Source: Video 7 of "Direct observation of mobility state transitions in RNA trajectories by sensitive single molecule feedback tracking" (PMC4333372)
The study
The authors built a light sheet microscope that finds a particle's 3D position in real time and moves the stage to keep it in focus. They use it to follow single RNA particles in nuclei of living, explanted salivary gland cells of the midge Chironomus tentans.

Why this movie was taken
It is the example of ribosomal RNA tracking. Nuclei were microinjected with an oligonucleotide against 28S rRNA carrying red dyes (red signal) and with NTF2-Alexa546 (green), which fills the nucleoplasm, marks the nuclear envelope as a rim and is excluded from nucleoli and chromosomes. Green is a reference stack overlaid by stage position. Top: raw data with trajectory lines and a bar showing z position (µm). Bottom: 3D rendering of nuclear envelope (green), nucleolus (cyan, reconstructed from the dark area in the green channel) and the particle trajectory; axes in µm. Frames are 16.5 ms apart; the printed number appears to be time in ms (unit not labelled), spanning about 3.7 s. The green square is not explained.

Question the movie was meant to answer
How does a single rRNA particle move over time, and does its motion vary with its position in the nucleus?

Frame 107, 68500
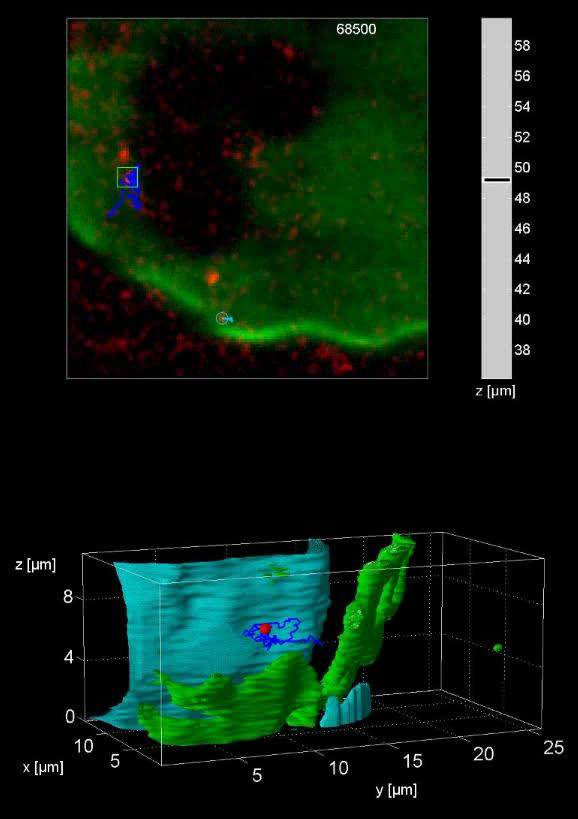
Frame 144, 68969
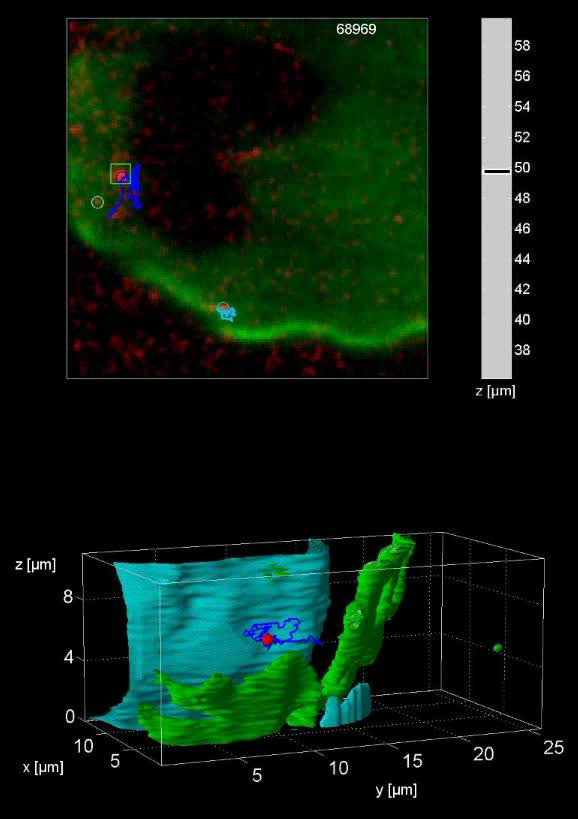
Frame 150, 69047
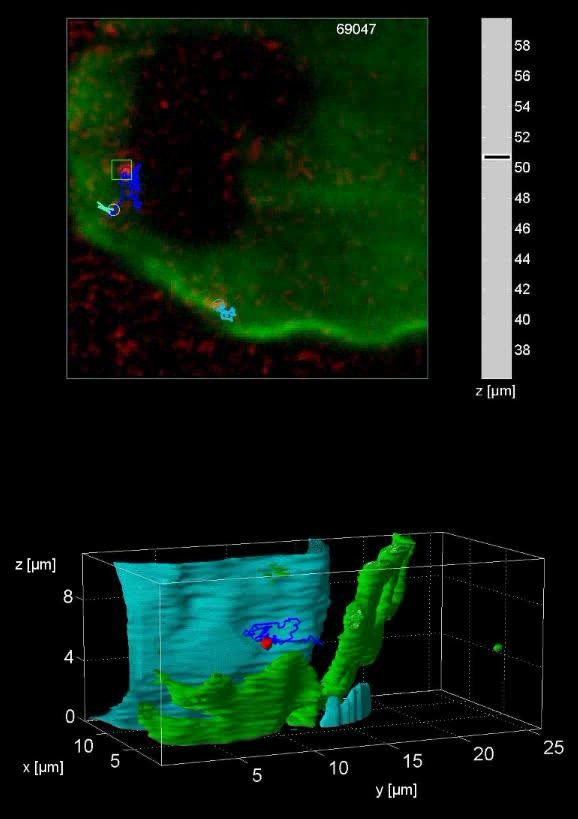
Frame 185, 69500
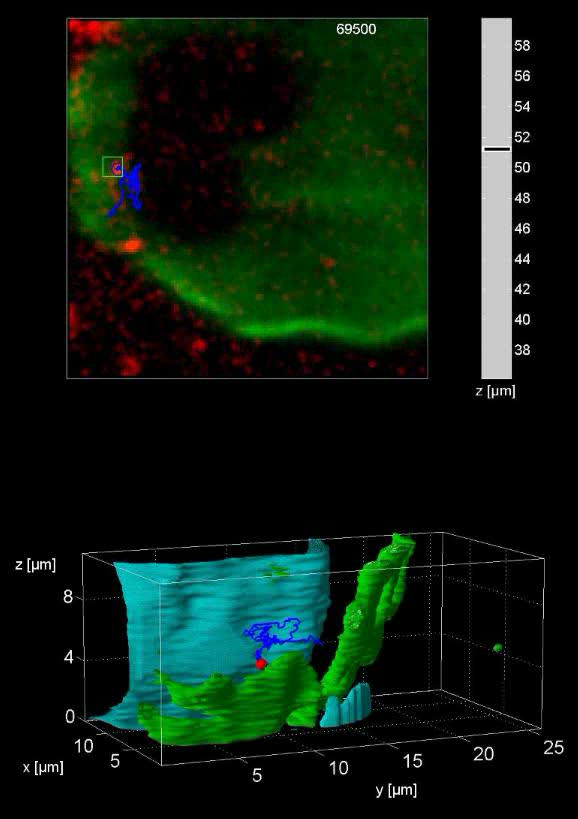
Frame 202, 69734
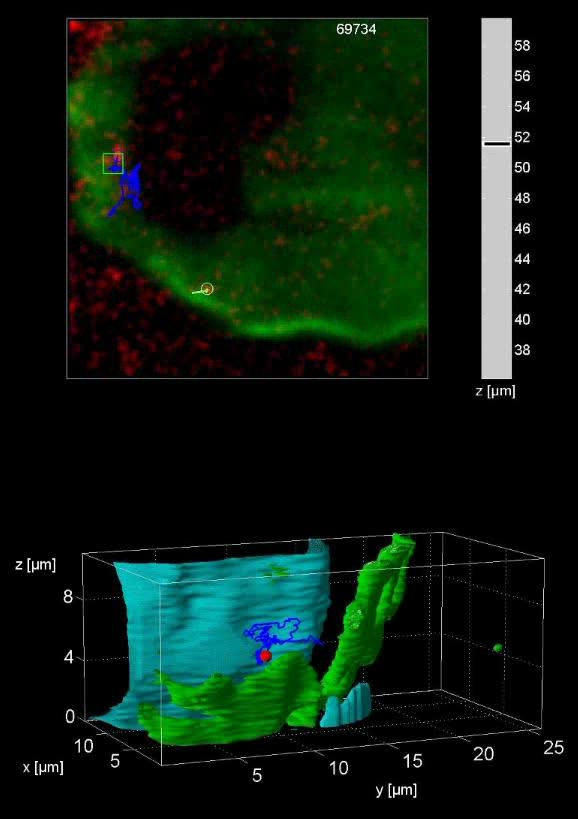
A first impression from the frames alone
A nominally free rRNA particle is held reversibly, twice, at the nucleolar rim and then released. Seen: the particle stays within about 0.1 µm from 68500 to about 68860. It shifts about a micrometre, then stays within about 0.2 µm from 69125 to 69406 and about half a micrometre until 69672. Before, between and after these periods it moves at about 2 µm²/s. Established: at that rate it should typically cover about 1.5 µm laterally during each tight hold. Inference: the nucleolar surface or a perinucleolar shell may have reversible docking sites with dwell times of several tenths of a second, acting on particles that are already outside. That could be late maturation, quality control or recapture, rather than one-way release. Crowding, an unseen chromatin cage or a static neighbour taking over the track could also explain it.

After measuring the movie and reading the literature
Ribosomal RNA particle pauses twice near nucleolus
One labelled ribosomal RNA particle really does stop twice for roughly half a second beside the nucleolus and then move off again, but this is the main result the source paper already plots and tests for this very movie.

Cells make ribosomal RNA in the nucleolus, and the finished particles then leave through the nucleoplasm. The first reader saw one labelled particle stop twice beside the nucleolus and move on, and suggested reversible docking of particles already outside. Three tests of that idea cannot be run here: many tracks scored by distance from the rim, a scrambled probe, and inert particles.

The stops are real: two holds, in one particle of one nucleus. I followed the tracking box through unique frames; about one frame in five is a near-repeat and was dropped. In frames 107-134 the position varied by 0.05-0.07 µm laterally. In frames 156-178 it varied by about 0.1 µm, then loosened until frame 196, with z wandering over 0.79 µm in the tight part. Median squared steps were 0.12 µm² before and after, against 0.007 and 0.036 µm² in the holds. Between them motion was about 1 µm²/s, not 2. In 5000 shuffles of the particle's own steps, none was as tight as either hold.

Could the track have switched to a stationary neighbour? At the second site red was 108 before, 181 during and 55 after, so no lasting spot sits there. In the first hold the drawn trajectory covers about two thirds of a dim spot, so identity is inconclusive, though the box arrived without an unusual jump. I put both being true holds of one particle at about 85%.

Where are they? Both lie at the half-level of the nucleolar edge, which is blurred over more than 2 µm. But 35-39 of 59 earlier positions were also within 0.5 µm of that edge while the particle moved freely. Nearness to the rim therefore does not by itself stop it, and one track cannot show that stalls prefer the rim. A nucleoplasm mRNA track also has a slow phase beyond its own shuffle (p = 0.004); a nuclear-envelope one does not (p = 0.09).

The paper reports this. It describes the particle diffusing through nucleoplasm, then repeatedly immobilised at the nucleolar border for 26 and 28 frames, with P' of 5.2e-5 and 1.7e-5. Figure 6 circles and plots both. The authors suspect a link with ribosome biogenesis. The nearest other paper opened finds pre-60S particles in HeLa cells mostly immobile in nucleoli and diffusing outside.

What is seen is two stops and their place. What holds the particle is untested: docking, recapture, quality control and tight trapping all remain. Nothing in the observation is new.

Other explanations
1. Track swap to a static neighbour in hold 1 (about 10-15%). For: dim, covered signal; a blinking spot about 1.9 µm above. Against: no entry jump.
2. Tight trapping in crowded or unseen chromatin or fibrillar material instead of specific docking (about 35%, as the nature of the hold). For: no DNA channel or inert particle; slow phase also in a nucleoplasm mRNA track. Against: hold 1 is near the measurement floor, though a tight cage would look the same.
3. Place is incidental: the particle spent 35-39 of 59 pre-hold positions within 0.5 µm of the edge, so holds there could be expected wherever it happened to be. Not excluded.
4. Repeated frames (under 2%): evenly spread and removed.
5. Chance run of small steps (under 1%): 0 of 5000 shuffles; paper's P' 5.2e-5 and 1.7e-5.

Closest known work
PMC4333372 (source, opened): same movie, particle and two holds; nothing new is left in the observation, only the recapture or quality-control wording, untested.
PMC8551241 (opened by keyword): pre-60S particles in HeLa cells mostly immobile inside nucleoli, diffusive in nucleoplasm (up to 1.7 µm²/s); no reversible rim docking in the passages found.
PMC11089468 (abstract only): slow outward rRNA flow in nucleoli, bulk.
PMC2909143 (opened by keyword): no match for rRNA or nucleolus.

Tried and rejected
First distance-to-edge map: spoiled by the overlay (constant near -0.17 µm); replaced by z-matched medians. Red brightness as an identity test in hold 1: inconclusive. Red at the hold 1 site afterwards: hidden by the drawn trajectory. 'No hold in mRNA movies': withdrawn, since the nucleoplasm track has a slow phase at p = 0.004. Chance and frame repeats: rejected. Searches found no other report of reversible rim docking of single rRNA particles.

